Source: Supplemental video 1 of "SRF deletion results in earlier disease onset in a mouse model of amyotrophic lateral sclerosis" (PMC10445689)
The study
The authors delete SRF, a neuronal activity-regulated transcription factor, in motoneurons of SOD1 G93A mice. In cultured cells they also express constitutively active SRF-VP16, and ask whether SRF affects autophagy and ALS-associated protein aggregates.

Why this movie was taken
It is the control condition of the live autophagy assay. HEK293 cells carry the p62-GFP-mCherry reporter and co-express SRF-VP16ΔMADS, which lacks the MADS box and cannot bind DNA. GFP is green and mCherry red, so their overlap looks yellow; a shift from yellow to red is read as enhanced autophagic flux. Imaging was on a Nanolive 3D Explorer (60×, holotomography plus fluorescence), shown as maximum-intensity projections; the grey cell image is presumably the label-free holotomography. Single panel. The paper states 90 min of imaging, one frame every 2 min; the file has 91 frames, so the exact interval is unsure. No clock or scale bar is visible in the frames supplied.

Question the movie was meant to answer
Does the colour of the p62 reporter signal change over time in cells expressing SRF-VP16ΔMADS, and if so how?

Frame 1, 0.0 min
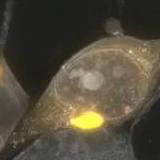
This HEK293 cell is handling p62, a receptor that binds ubiquitinated proteins, self-assembles into bodies and links its cargo to LC3 on forming autophagosomes. Once an autophagosome fuses with a lysosome, acid quenches the GFP on the tandem reporter while mCherry persists, so loss of GFP relative to mCherry reports delivery to an acidic compartment. Because SRF-VP16ΔMADS cannot bind DNA, it should not activate SRF target genes, and the movie should therefore show baseline p62 handling.

At the start, most of the concentrated reporter sits in one large body pressed against the nucleus, where GFP and mCherry are both strong, so this p62 has mostly not reached acidic lysosomes. The body spans roughly a third of the nuclear length, far larger than a typical autophagosome, so it is probably a p62 condensate or aggregate, perhaps promoted by overexpression. Its core is saturated, more in mCherry than in GFP, so the unsaturated glow around it is a fairer baseline: mCherry displays at about 1.4 times GFP there and about 1.9 times in the granular cytoplasm. Display scaling sets these values, so only their later change can report flux. One small mCherry-dominant spot near the nuclear edge may be an autolysosome, hinting at some basal flux. The cell looks healthy, with an intact nuclear outline and dense, probably nucleolar, bodies; the adjoining cell beneath it shows little reporter.

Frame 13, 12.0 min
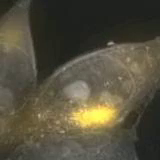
The cell keeps most of its concentrated p62 in one juxtanuclear body that remains strong in both GFP and mCherry, so the bulk has still not been acidified. The body is compact and sharp-edged through 2 min, rounds up and frays from 4 to 6 min, then draws out to more than twice as long as wide alongside the nucleus by 8 to 12 min. This may be a p62 condensate being deformed by the moving cell, but fluorescence defocus could also soften its outline. The dimmed body looks more mCherry-weighted, yet its unsaturated glow keeps the starting ratio of about 1.4; GFP simply drops below saturation before mCherry does, so this is not flux. The cytoplasm goes the other way, its mCherry-to-GFP ratio falling from about 1.9 to 1.6. The mCherry-dominant spot is gone within a minute and no clear successor persists, which weakens my earlier hint of basal flux.

The cell is mechanically active: a rounded surface bleb shrinks and is largely gone by 4 min, probably through actomyosin-driven retraction, and the cell leans and elongates. The probable nucleoli rearrange between frames, consistent with nuclear rotation or deformation, while the nucleus stays intact.

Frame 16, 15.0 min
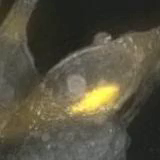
The p62 body is being reoriented with the cell rather than dissolved or delivered to lysosomes. It dims and blurs at 13 and 14 min, then is compact, sharp-edged and strong in both GFP and mCherry at 15 min. Its long axis tilts progressively until it lies obliquely, closer to the cell's own long axis. Such quick recovery makes it likely that the earlier fraying was mostly defocus, so my suggestion of a loosening condensate is weakened. The mCherry-weighted rim has not grown either, and I see no sustained loss of GFP, which fits low basal flux, although saturation could still hide a small shift. By 15 min the body partly overlaps the nucleus in projection, so it probably lies above, below or in a nuclear indentation.

The movement probably reflects cortical contractility and pulling by neighbours. Between 14 and 15 min a new bleb bulges from the cell's free surface, while the neighbour across the gap narrows and its edge curves inward.

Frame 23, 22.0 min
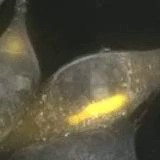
The p62 body is changing shape as it moves with the cell, still with no sign of bulk delivery to acidic lysosomes. It is short and broad at 17 to 18 min, then lengthens along the nuclear margin and by 20 min extends a thinner tail toward the granule-rich cytoplasm. Both GFP and mCherry stay strong. The dimmer tail looks slightly more mCherry-weighted, but with the main body saturated the two cannot be compared fairly. The lengthening could reflect a deformable p62 assembly squeezed between nucleus and cortex, rotation of a flattened body, or a smaller adjoining body coming into view. By 20 min it lies mainly along the nuclear edge, favouring a cytoplasmic position beside or indenting the nucleus.

The bleb has collapsed by 16 min, leaving only a small dense remnant, consistent with cortical actomyosin repair. The cell's upper edge then smooths and its tilt relaxes, with the body tilting back too. In the neighbour across the gap, diffuse reporter resolves into a rounded juxtanuclear patch positive for both fluorophores, possibly p62 gathering or simply a change of focus.

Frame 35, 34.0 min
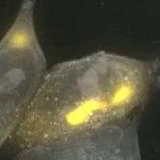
The p62 body is being redistributed and nearly divided, not acidified in bulk. Through 28 min it stretches along the nuclear margin while the thin tail fills in; the middle then thins at 30 min, necks at 32 min, and by 34 min two lobes are joined only by a faint bridge. Both lobes stay strong in GFP and mCherry. The tail's earlier mCherry weighting has disappeared as it brightened, so that was not a sign of flux; the dim bridge's similar tint deserves the same caution. Necking suggests a deformable, perhaps liquid-like condensate pulled apart by nuclear movement or cytoskeletal forces, but two overlapping bodies rotating apart could look alike.

The elongated, probable nucleolus swings within the nucleus, consistent with nuclear rotation. Between 32 and 34 min the cell's far extension withdraws and its end rounds up, probably through contraction or loss of attachment. In the neighbour, the dual-positive patch becomes brighter and more compact, modestly favouring p62 gathering, though focus could contribute.

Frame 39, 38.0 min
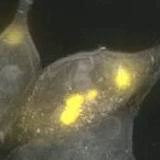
The stretched p62 assembly has now come apart, with the pieces still outside acidic lysosomes in bulk. The faint bridge persists at 35 min, is barely visible at 36 min and is gone by 37 min, when the distal lobe has rounded up. The thin end of the larger lobe then necks into a small third body, nearly separate by 38 min, while the main piece gains a slight waist and swings to a steeper angle. Necking, separation and rounding strengthen the case for a deformable, probably viscous condensate, although separate bodies packed together remain possible. All three pieces stay positive for GFP and mCherry, so this is fragmentation without evident flux.

Cell spreading may have completed the split but did not start it. The neck had already formed while the far extension was withdrawing; that end extends a tapering process again from 35 min, and only then do the lobe centres move apart, by over 40% between 36 and 38 min. The turning of the larger lobe also allows nuclear or cytoplasmic movement as a pull. The neighbour's patch dims and broadens, so my suggestion that p62 was gathering there is weakened; focus explains it equally well.

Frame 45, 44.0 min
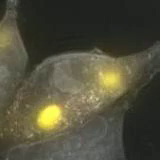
The main p62 body is relaxing into a compact shape, as a viscous condensate driven by surface tension would. Its waist fills in by 39 min, it is still elongated at 41 min, and by 43 to 44 min it is a smooth oval. The small third body dims against its tip and is no longer distinct by 41 min. It was probably reabsorbed, so the separation I expected at 38 min did not last, although dispersal or defocus could also remove it. That piece looks mCherry-weighted at 39 to 40 min, but as with the earlier dim bridge, this is too brief to call acidification.

The oval also moves away from the nucleus and the distal lobe, and granule-rich cytoplasm occupies the gap, probably through cytoplasmic flow or nuclear movement. The distal lobe fades and blurs without losing GFP selectively, so defocus or spreading is likelier than lysosomal delivery. A faint mCherry tint remains on some granules, but the cytoplasm as a whole has moved toward GFP, its mCherry-to-GFP ratio down from about 1.9 at the start to below 1.4. The glow around the main body has fallen from 1.4 to below 1.3, and the neighbour's patch falls too. Flux or GFP bleaching would push the other way. The probable nucleolus appears broader, consistent with nuclear rotation.

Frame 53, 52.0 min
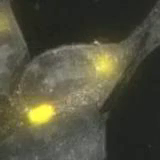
The p62 pool is holding steady in two separate bodies while the cell stretches around it. The main body stays compact and strong in both GFP and mCherry, varying between a broad and a longer oval without necking again. The distal lobe is faint and blurred around 45 to 47 min, brightens by 49, dims at 51 and sharpens again by 52 min, always positive for both fluorophores. Its repeated recovery favours defocus over the spreading I had allowed for. The mCherry tint among the granules has not built up: by 52 min it is mostly a small patch beside the nucleus, and the cytoplasm and the glow around the main body continue to shift slowly toward GFP, which is against both sustained flux and dominant GFP bleaching.

At 49 min small blebs appear along the cell's free edge, its process swells and the edge of the neighbour across the gap roughens; all three have smoothed by 50 min. Cortical contraction may have run through both cells, but a brief disturbance of the culture could do the same. The process then lengthens and straightens by 51 to 52 min, and a gap opens between its base and the neighbour beneath, probably through traction plus loosening of that contact. The probable nucleoli appear as two rounded bodies at 48 min, then become indistinct, consistent with nuclear rotation or focal change.

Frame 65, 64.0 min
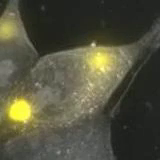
The main p62 body is relaxing into a near-sphere, as a viscous condensate would once the forces deforming it ease. It is drawn into a wedge by 56 min, becomes a broad oval at 58 and looks almost round by 62 to 64 min, while shifting farther from the distal lobe. A flattened body turning toward the viewer could look similar. It now sits where neighbouring cells overlap in projection, so its boundary with them is unclear.

Both bodies keep GFP and mCherry, again giving no evidence of bulk acidification. Faint mCherry and GFP fringes along the main body's edge around 56 min do not persist, which fits movement or misalignment between channels better than flux.

Granules line the cell's lower margin by 58 to 62 min, and some gather around the main body, perhaps organelles carried along cytoskeletal tracks. The cell's domed free edge straightens as the adjoining cell advances against it, suggesting tension. The gap beneath the process widens, leaving a thin strand by 64 min, probably a retraction fibre. The probable nucleoli are sharp at 58 to 62 min, then blur, most likely with focus or nuclear rotation.

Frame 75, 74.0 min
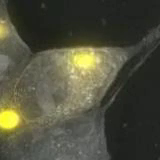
The cell is carrying two separate p62 bodies as it shifts, with still no sign of bulk acidification. The main body stays nearly round through 72 min and is only slightly oval at 74, so its compact form has lasted about 10 minutes from several views. That favours a relaxed, cohesive condensate over a flattened body briefly turned toward the viewer. The distal lobe sharpens and brightens from 69 to 72 min, then broadens along the free cortex at 74. GFP and mCherry recover together, so refocusing is likelier than new p62 recruitment.

The surrounding granules lose much of their mCherry tint by 74 min and look more evenly dual-positive. The glow around the main body keeps moving toward GFP as well, so the trend is shared by bodies and cytoplasm and opposes accumulating flux.

The cell and both neighbours show little net movement until 73 min, then shift together in one step by 74 min. Small specks outside the cells stay put, which argues against a plain stage shift, so collective contraction or traction across shared adhesions is possible. The probable nucleolus becomes bilobed at 71 to 72 min, then elongates, consistent with nuclear rotation. A curved margin appears between nucleus and main body by 74 min; it could be nuclear envelope or cell border, so which cell holds this body is uncertain.

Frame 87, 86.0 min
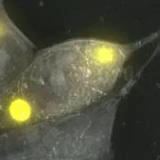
The p62 pool stays in two cohesive bodies, with no sustained shift toward an acidified, mCherry-only state. The main body is squeezed into an oblique oval at 78 min, is broader by 80 and nearly spherical at 84 to 86 min, as expected if a viscous condensate relaxes after local compression. The distal lobe, irregular and blurred at 80 min, also becomes compact and round by 84 to 86 min, although refocusing could contribute. Diffuse mCherry tint appears near the nucleus at 78 min, fades, then returns at 86 min without selective GFP loss from either body, so it is weak evidence for flux.

The cell is drawing in its process: between 82 and 86 min the base narrows, the cell end rounds and the free edge domes, leaving strands across a wider gap. This probably reflects actomyosin contraction with partial loss of adhesion. By 86 min the boundary with the neighbour beneath runs below the main body, so that neighbour is unlikely to hold it. The changing arrangement of probable nucleoli still fits nuclear rotation.

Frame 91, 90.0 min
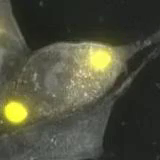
The cell ends the recording with its p62 still in two cohesive bodies that are strong in both GFP and mCherry, and the reporter has shifted slowly toward GFP, the opposite of acidification. The glow around the main body now shows mCherry at only about 1.1 times GFP, against 1.4 at the start, and the cytoplasm about 1.2 against 1.9. The main body varies only between round and slightly oval. The distal lobe sharpens and brightens at 89 to 90 min in both fluorophores, again more like refocusing than recruitment. The cytoplasmic mCherry tint fluctuates among the granules without accumulating, and by 90 min a similar tint lies in the gap beside the cell, so channel misalignment or movement between exposures probably explains some of it.

The drift is probably not specific to these bodies: the neighbour across the gap shares it, and even the reporter-poor cell beneath loses some of its red-channel excess. mCherry bleaching, or new reporter whose GFP matures first, could cause it, and either could mask a little flux. The cell's end rounds further while its process remains attached, and the neighbour beneath draws back its free edge, consistent with continued actomyosin tension. The result fits low net flux with DNA-binding-deficient SRF-VP16ΔMADS, but SRF's effect can only be judged against active SRF-VP16.

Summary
P62 gathers ubiquitinated cargo into bodies and links it to autophagosomes. On lysosomal delivery, acid quenches GFP while mCherry persists. This HEK293 cell instead keeps most of its concentrated reporter in large dual-positive bodies, probably condensates or aggregates favoured by overexpression.

One body lies beside the nucleus at 0 min. It stretches along the nuclear margin from 20 to 28 min, necks at 32 min and separates into two main pieces by 37 min. The larger piece rounds to an oval by 44 min and is nearly spherical at 64 min. The pieces more than double their spacing between 36 and 58 min, then hold it roughly steady. The distal body fades and recovers repeatedly, mostly through focus, and is compact by 90 min. The cell meanwhile retracts blebs (early, at 15 to 16 and at 49 to 50 min), extends a process, then draws in its base from 82 to 86 min. Actomyosin tension and nuclear movement probably supplied the deforming forces. The bodies therefore moved and divided without evident bulk acidification.

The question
Yes, the reporter's colour changes, but slowly toward GFP rather than toward mCherry. In the unsaturated glow around the main body, displayed mCherry falls from about 1.4 to 1.1 times GFP, and in the cytoplasm from about 1.9 to 1.2. The fall is already clear by 44 min and is shared by the neighbour across the gap. Part of it is field-wide, since the reporter-poor cell beneath drifts the same way, but the fall around the body remains after allowing for that (1.4 to 1.15). mCherry-weighted spots, tail and tint are transient or reflect clipping. mCherry bleaching, or newly made reporter whose GFP typically matures sooner, could explain the drift; one live-cell comparison found similar bleaching half-lives for mCherry and EGFP (21 and 23 s; PMC12148025), so bleaching of mCherry alone cannot be assumed.

The movie argues against large-scale acid delivery in this cell. In a companion recording from the same study (condition not verified, display processed differently), the dual-positive area disappears while the mCherry-only area grows about 15-fold, so a large shift would be recognisable. Small flux could be masked by the opposing drift, saturation and focus. One control cell cannot establish SRF's effect. The companion files hold 45 or 46 frames, fitting 90 min at 2 min per frame; this one holds 91 distinct frames, so it was either sampled every minute or lasted about 3 h, and all times here would double in the second case.

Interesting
1. The p62 body necks, splits and rounds (32–64 min), suggesting viscous, liquid-like material. In other cells, p62-GFP bodies are spherical, fuse and recover slowly after bleaching (PMC5939046), while endogenous bodies are described as low-liquidity gels (PMC7782522). Confidence is moderate, because packed bodies separating or rotating could look similar. FRAP and unsaturated 3D imaging would test fluidity, and blebbistatin would test whether actomyosin provides the pull.

2. The two final bodies together cover about twice the projected area of the starting body, so p62 may have kept accumulating. Confidence is low, since the stretched assembly already covered about 1.7 times that area at 30 min, and saturation, depth and focus distort apparent size. Calibrated volumes, cycloheximide and bafilomycin A1 could separate synthesis from slow turnover; mCherry-only controls would measure bleaching.

3. The probable nucleoli repeatedly change arrangement, most likely through nuclear rotation, which might help shear or reposition the adjacent p62 body. Confidence is moderate for rotation and low for the link. A histone marker with 3D tracking could test whether rotation precedes stretching, and disrupting LINC complexes or dynein could test dependence.

